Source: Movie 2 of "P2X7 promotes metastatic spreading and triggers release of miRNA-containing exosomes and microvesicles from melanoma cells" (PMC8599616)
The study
The authors study P2X7, a cation channel opened by extracellular ATP, in human and mouse melanoma cells, mouse models and patient samples. They ask whether it has a role in tumour spread and in what the cells release into their surroundings.

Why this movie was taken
It is one of three confocal movies, one per melanoma line; the text assigns this one to the human line Ma-Mel-19. Live cultured cells, in a sucrose-based saline containing calcium, are stimulated with the P2X7 agonist BzATP (500 µM). Red is PKH26GL, which labels cell membranes; green is quinacrine, used to stain ATP and nucleic acids. Single panel, red and green merged, 30 frames. The methods give one image every 30 s for 15-30 min after stimulation; no clock or scale bar is visible in the two frames checked, and it is not stated whether the first frame precedes the BzATP.

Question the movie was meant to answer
Do the membrane and quinacrine signals of these cells change over time with BzATP, and if so how and where?

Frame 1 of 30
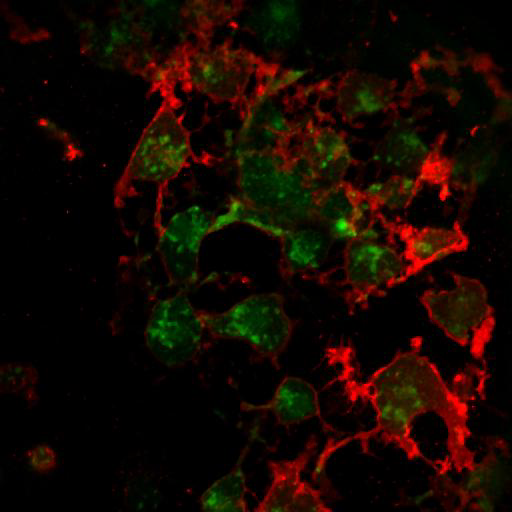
These Ma-Mel-19 melanoma cells carry P2X7, a trimeric channel that extracellular ATP opens to let Na⁺ and Ca²⁺ in and K⁺ out. In other cells, strong P2X7 activation drives Ca²⁺-dependent cytoskeletal and lipid rearrangement, membrane blebbing and shedding of vesicles. BzATP substitutes for ATP here, and the low-sodium sucrose saline probably strengthens the response, since extracellular Na⁺ dampens P2X7. The experiment asks whether the cells remodel or shed membrane, and whether their quinacrine-stained stores move or empty.

The cells are currently attached in a loose network, some rounded and others angular, joined by thin processes. Their plasma membranes look continuous, with PKH26 outlining most bodies as a thin rim. Quinacrine sits in grains and clusters inside the cells, as expected for a weak base trapped in acidic, ATP-rich vesicles such as lysosomes or melanosome-related organelles, over a weaker diffuse signal. Cells differ: some have strong quinacrine and faint rims, others heavy PKH26 and less quinacrine, probably reflecting uneven dye uptake as well as physiology.

Lumpy, PKH26-rich material already lies along several edges and between cells. It could be ruffles, retraction remnants, shed membrane or dye aggregates. Because this frame may follow BzATP, it cannot be assumed to show rest; only later change can indicate a response.

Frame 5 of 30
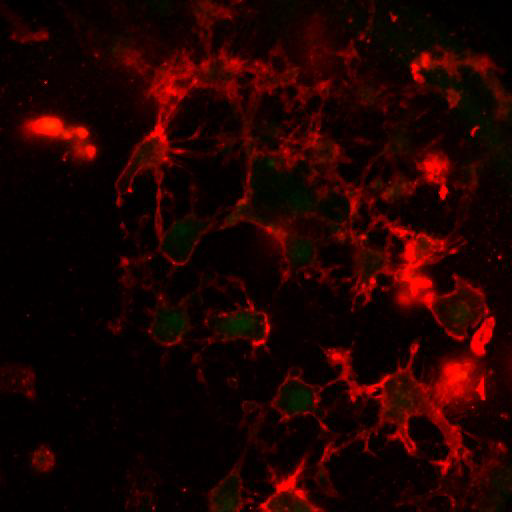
The cells abruptly lose their granular quinacrine signal, then contract and remodel their membranes. The first two frames are nearly identical and the loss comes in one step in every cell, so BzATP probably arrived between frames 2 and 3, making frame 1 a likely baseline. Gradual bleaching fits poorly. P2X7-driven Ca²⁺ entry could make vesicles release their contents or make lysosomes leak, as in macrophages (PMC8863609), but collapse of vesicle acidity would also free the dye, and the triethylammonium in common BzATP salts can shift pH; a focus shift may add to the loss.

The loss is not the end of the intracellular signal. A smooth central quinacrine signal is dim at frame 3 and then roughly triples by frame 5 in the two round cells and the paired cell beside one of them, but barely changes in the large pale cell. Freed dye moving onto nucleic acid is the likeliest reason, although contraction also makes the cells thicker.

Over frames 3 to 5 most cell bodies narrow, leaving PKH26-lined fibres still anchored where their edges were, most clearly around the angular cell at the network's edge. This suggests actomyosin contraction faster than adhesions release. Meanwhile, blurred PKH26-rich masses swell beside two cells and on an isolated fragment, probably large blebs rising out of focus; shedding is not shown.

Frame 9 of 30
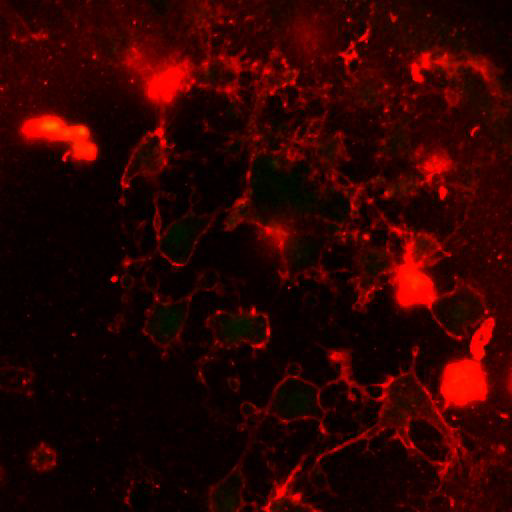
The contraction gives way to smoother, rounder cell outlines, while PKH26-rich membrane gathers into dense masses and a diffuse PKH26 haze builds up outside the cells. The mass near the branched cell becomes compact and sharp-edged by frame 7, a second rounds up more gradually beside the neighbouring cell, and a third condenses from the meshwork above the angular cell. Because their interiors appear filled rather than rimmed, simple large blebs now seem less likely. Quinacrine brightens in two of these masses and in the isolated one just as it falls in the cells, which fits heavily stained, permeabilised material, although spill-over from saturated PKH26 could do the same.

The haze rises fastest over frames 7 to 9 and lies over the upper network and beside the right-hand cells, while cell interiors stay dark against it and the open area away from the network gains little. It could be membrane or dye dispersed too finely to resolve, or glow from PKH26-rich material above the plane.

The lower round cell regains its starting width by frame 7 and then exceeds it as its spiky edge smooths, consistent with swelling from ion and water entry. However, the angular cell's anchored fibres fade as the masses sharpen, so an upward focus shift may explain part of both changes. Small PKH26 rings show more clearly beside several cells, and one cell's rim becomes beaded, suggesting small blebs or vesicles; detachment is not shown.

The smooth central quinacrine peaks at frames 6 to 7 and has roughly halved by frame 9, through dye leakage, bleaching or defocus.

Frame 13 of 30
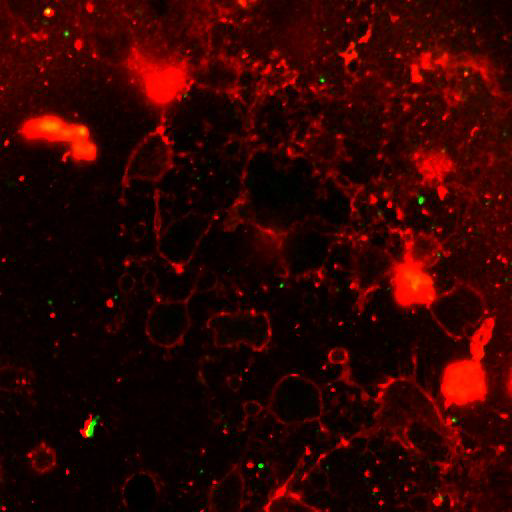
The cells lose nearly all their remaining quinacrine and keep rounding, and then many small particles appear around them. PKH26 rims stay largely continuous as the interiors darken, so the cells have not broken apart, though rim continuity cannot exclude permeabilised membranes. Their spiky or beaded edges smooth, consistent with swelling, and a clump above the lower round cell opens into a ring on a stalk, as an inflating bleb would. Continued upward focus drift could contribute to both.

Isolated PKH26 particles appear first, a mixed PKH26–quinacrine particle is clear by frame 12, and particles are scattered even over cell-free areas by frame 13. Most carry one dye; offset signals in the mixed one could reflect motion between channel scans. Shed membrane vesicles and released quinacrine-bearing organelles are plausible, since P2X7 triggers microvesicle shedding in other cells. However, no particle is seen budding from a cell, and the nearly field-wide arrival also fits debris or dye aggregates carried by fluid.

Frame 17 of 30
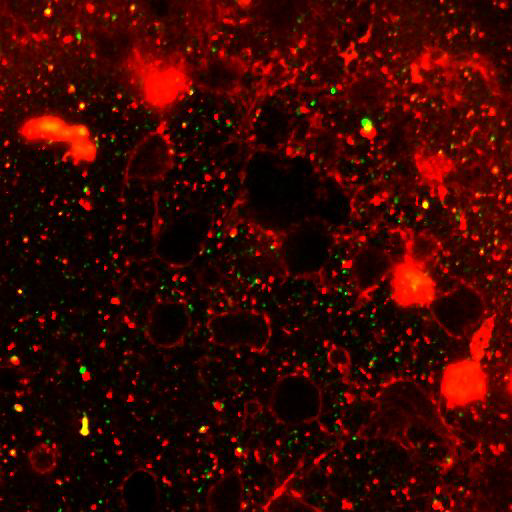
The fluid around the cells keeps filling with PKH26- and quinacrine-bearing particles, while the cells themselves change little. The rise is progressive, about sevenfold for quinacrine spots over these four frames: particles first thicken around the cells, then become common in the cell-free areas too. They largely spare the dark cell interiors, which places most of them outside the cells. Their positions differ between frames, suggesting suspended, drifting particles.

The mixed particle supports motion between channel scans: its two signals were offset in frame 13, but coincide once it stays in place. About a third of the quinacrine spots now coincide with a PKH26 spot, far more than the few per cent expected by chance, so a real subset carries both dyes. The rest have no clear PKH26 partner, although brisk motion could hide some.

Sustained vesicle release is plausible, perhaps of membrane-wrapped acidic or nucleic-acid-containing material. In microglia, vesicles appear close to the cell surface within about a minute of BzATP (PMC5684115); here they appear minutes later and no budding is visible. The dense masses do not obviously shrink, and diffusion alone would spread larger particles slowly, so flow or settling probably contributes. The ring on its stalk narrows and small rings fade, consistent with blebs retracting or leaving focus.

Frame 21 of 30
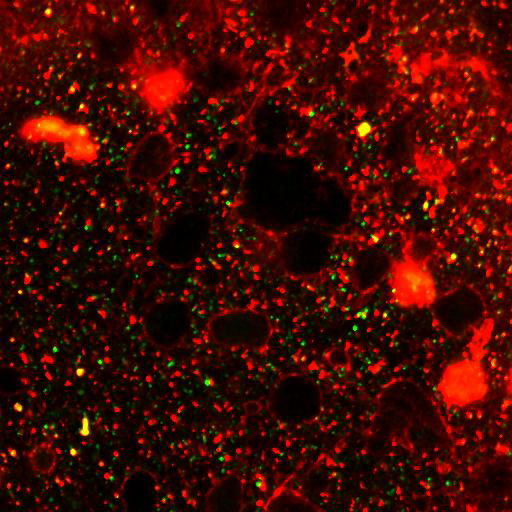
The medium around the cells keeps gaining PKH26- and quinacrine-bearing particles, while the cells finish smoothing and rounding without breaking up. The rise is steady, and regions beside and far from cells are now almost equally crowded, so particles are arriving faster than they leave or settling into this plane. Cell interiors stay nearly particle-free behind thin rims, so the membranes still exclude particles of this size, although smaller pores would not show.

The rectangular cell, now oval, begins to regain quinacrine. A weak, smooth signal returns to its interior from about frame 19, after near-darkness at frames 15 to 18, and a trace follows in the angular cell and the cell beside a dense mass. The lower round cell and the narrow dark cell stay dark among equally dense particles, so the return is specific to certain cells; dye re-entering and binding nucleic acid is a likely reason.

The oval cell has lost its corner spike, and a thin process near the narrow dark cell fades as that cell broadens, consistent with retraction and continued swelling, or with a slightly higher focal plane. The upper dense mass loses its hazy fringe and the lower mass's tail thins, so some of this material may be dispersing, but neither supplies an obvious source for so many particles.

Prolonged P2X7-driven shedding remains plausible. With no budding seen and little loss of cell size, contributions from cells outside the plane, settling debris or PKH26 aggregates remain open.

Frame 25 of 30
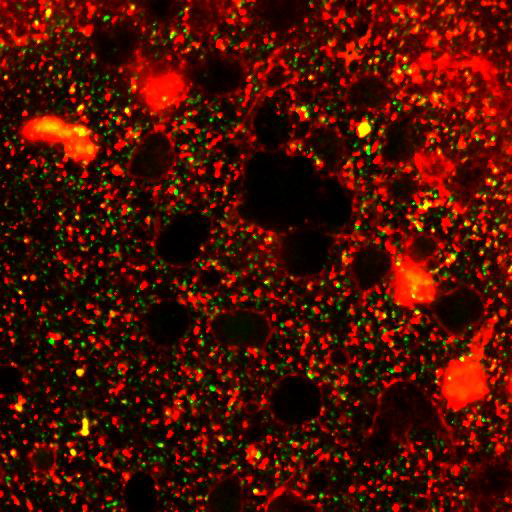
The medium keeps gaining PKH26- and quinacrine-bearing particles, while the cells hold their size and rounded outlines. Several faint cells in the upper cluster now stand out as dark bodies because particles crowd around but do not enter them, so their surfaces still exclude material of this size. The rise is steady, with no burst tied to any one cell.

Stationary mixed particles stay sharp throughout, so focus drift explains little of this increase. The cell-free margin beside the elongated dense mass is somewhat sparser than the areas around cells. That fits a source near the cells, though uneven flow or a tilted plane could do the same.

Quinacrine keeps returning as a smooth signal in the oval cell, and weakly in the angular cell, the cell beside a dense mass and two or three of the upper cluster, while their neighbours stay dark. Recovery therefore differs between cells in the same fluid.

The dense masses become more mottled and keep gaining quinacrine, with grains on two of them, from trapped particles or uncovered contents. A mixed cluster below the lower round cell stays near one place over the last two frames, perhaps loosely held, or by chance in so dense a field. The small rings also persist in place, so they are unlikely to be the drifting particles' main source.

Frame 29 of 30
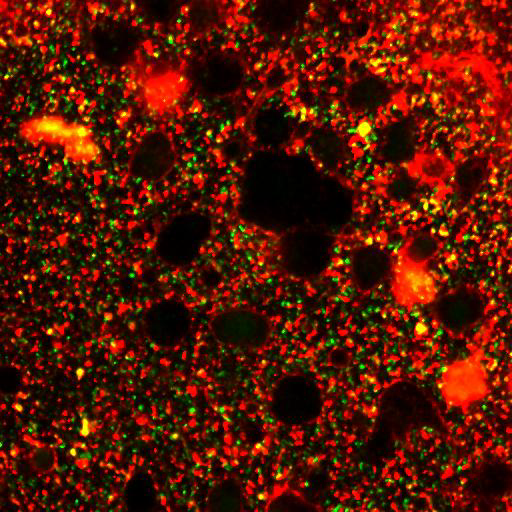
The medium keeps gaining PKH26- and quinacrine-bearing particles, while the cells hold their rounded shapes and still exclude them. The margin beside the elongated mass is filling too, so the particles are spreading or settling beyond the cells rather than staying near them. Doubly labelled particles grow in number around the upper cluster, but only in step with the rest: about four in ten quinacrine spots there also carry PKH26, as before. They may be membrane-wrapped quinacrine stores or aggregates taking up both dyes. Individual release events are still not visible.

Several PKH26 rims and thin processes fade and the lower mass's tail shrinks, consistent with membrane loss, retraction or a slightly higher focal plane. Smooth quinacrine strengthens clearly in the oval cell and in the one beside a dense mass, and more weakly in the angular cell and several of the upper cluster. The lower round cell, the narrow dark cell and the large pale cell stay dark, although the first two are surrounded by equally bright particles, so stray light does not explain it. Dye re-entry with nucleic-acid binding would; granular stores do not return.

The mixed cluster below the lower round cell is gone by frame 26, so it was at most loosely held.

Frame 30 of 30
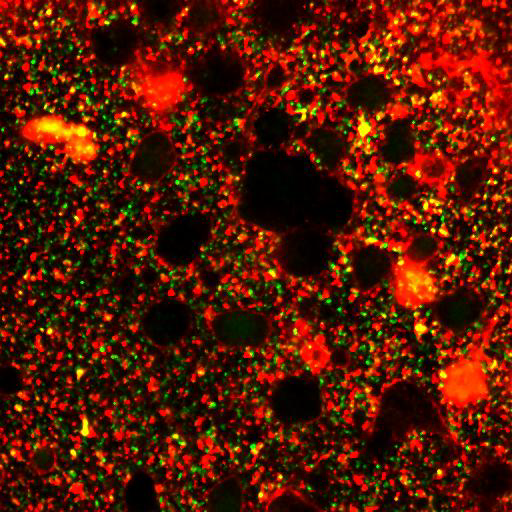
The cells hold their rounded shapes and still exclude the crowded PKH26- and quinacrine-bearing particles, but a large PKH26-rich clump with a dark centre appears between the oval cell and the lower round cell. It was absent one frame earlier, and neither neighbour shrinks or joins it by a visible neck. It therefore more likely drifted or settled into this plane than budded here; a membrane fragment, a detached bleb or an aggregate of particles all fit. Such an arrival shows that sizeable membrane material is moving in the fluid, and supports transport as one contributor to the particle rise.

The PKH26 band beside the upper cluster looks more broken and granular, possibly fragmenting or being overlaid by particles. Smooth quinacrine is still rising in the oval and angular cells and parts of the upper cluster, but granular quinacrine stores have not returned.

Over the movie, the cells lose vesicular quinacrine abruptly and contract, then round up while membrane-labelled particles accumulate outside and some cells take back a diffuse quinacrine signal. P2X7-driven shedding fits this order, but without visible budding or an unstimulated control, the source remains unproven.

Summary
P2X7 is an ATP-opened channel that, in other cells, lets in Ca²⁺, loosens membrane from cytoskeleton and triggers vesicle shedding. Times assume 30 s per frame, counted from frame 1. The Ma-Mel-19 cells begin attached, angular or rounded, with PKH26 rims and granular quinacrine stores. At about 1 min (frame 3) they lose the granular signal in one step, so BzATP probably arrived just before. A smooth central quinacrine signal then grows in many cells, peaking at about 2.5–3 min, before fading. By 2 min several cell bodies narrow, leaving anchored fibres; by 4 min outlines smooth, PKH26-rich masses have become compact and a diffuse PKH26 haze has built up outside the cells. From 4 to 8 min the cells lose residual quinacrine and round up, consistent with swelling, although a focus shift may contribute. Particles carrying PKH26, quinacrine or both multiply around the cells from about 6 min and accumulate until 14.5 min. From about 9 min some cells regain smooth quinacrine. The cell bodies persist and exclude the particles. Shedding fits this order, but so do settling, flow and dye aggregates, and no budding is seen.

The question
Yes, both signals change, but the movie answers only partly. Quinacrine in the cell interiors drops by roughly 85–90% between frames 2 and 3, partly rises again as a smooth signal to frames 6–7, fades to near-darkness by frames 15–17, and returns in some cells from frame 19. PKH26 shifts from thick, spiky edges to thinner, smoother rims, with dense masses beside some cells (frames 5–9) and extracellular haze (mainly frames 7–9). Outside the cells, particles bearing either or both signals appear by frames 12–13, crowd the field from frame 17 and keep increasing to frame 30. The timing and place of these changes are clear. The study's movies of two other melanoma lines show the same early stepwise quinacrine loss, as expected if adding the agonist solution causes it, but far fewer particles. That BzATP or P2X7 caused the changes, and that the particles came from these cells, is not shown: addition is unmarked, and none of the three movies is a vehicle or P2X7-blocked control.

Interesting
1. The cells lose granular quinacrine about 5 min before mixed particles appear, and PKH26 haze builds up in between. Store emptying or loss of acidity may therefore be separate from particle release. In microglia, BzATP-evoked vesicles appear near the cell surface within about a minute (PMC5684115), so the delay here is notable. The order is clear, its meaning uncertain. Test with a pH-insensitive lysosomal cargo, a luminal pH sensor and an ATP-release assay, with a P2X7 antagonist and a pH-matched vehicle.

2. Roughly 30% of quinacrine spots coincide with PKH26 from frame 15 to the end, well above chance, and this fraction does not grow as the particles multiply. The mixed ones may be membrane-wrapped acidic or nucleic-acid-rich cargo, or aggregates binding both dyes; PKH26 is known to form vesicle-like dye particles (PMC12087298), so confidence is low. Test by collecting particles for electron microscopy, nuclease and detergent treatment, and vesicle markers, alongside cell-free dye with BzATP.

3. The oval cell and several others regain smooth quinacrine from about frames 19–21 onward, without grains, while other cells among equally bright particles stay dark. The difference between cells is clear and makes stray light an unlikely cause. Dye may re-enter and bind nucleic acid while acidic stores stay disabled, but this mechanism is a guess. Test with an impermeant DNA dye, a lysosomal pH probe and BzATP washout, using z-stacks.

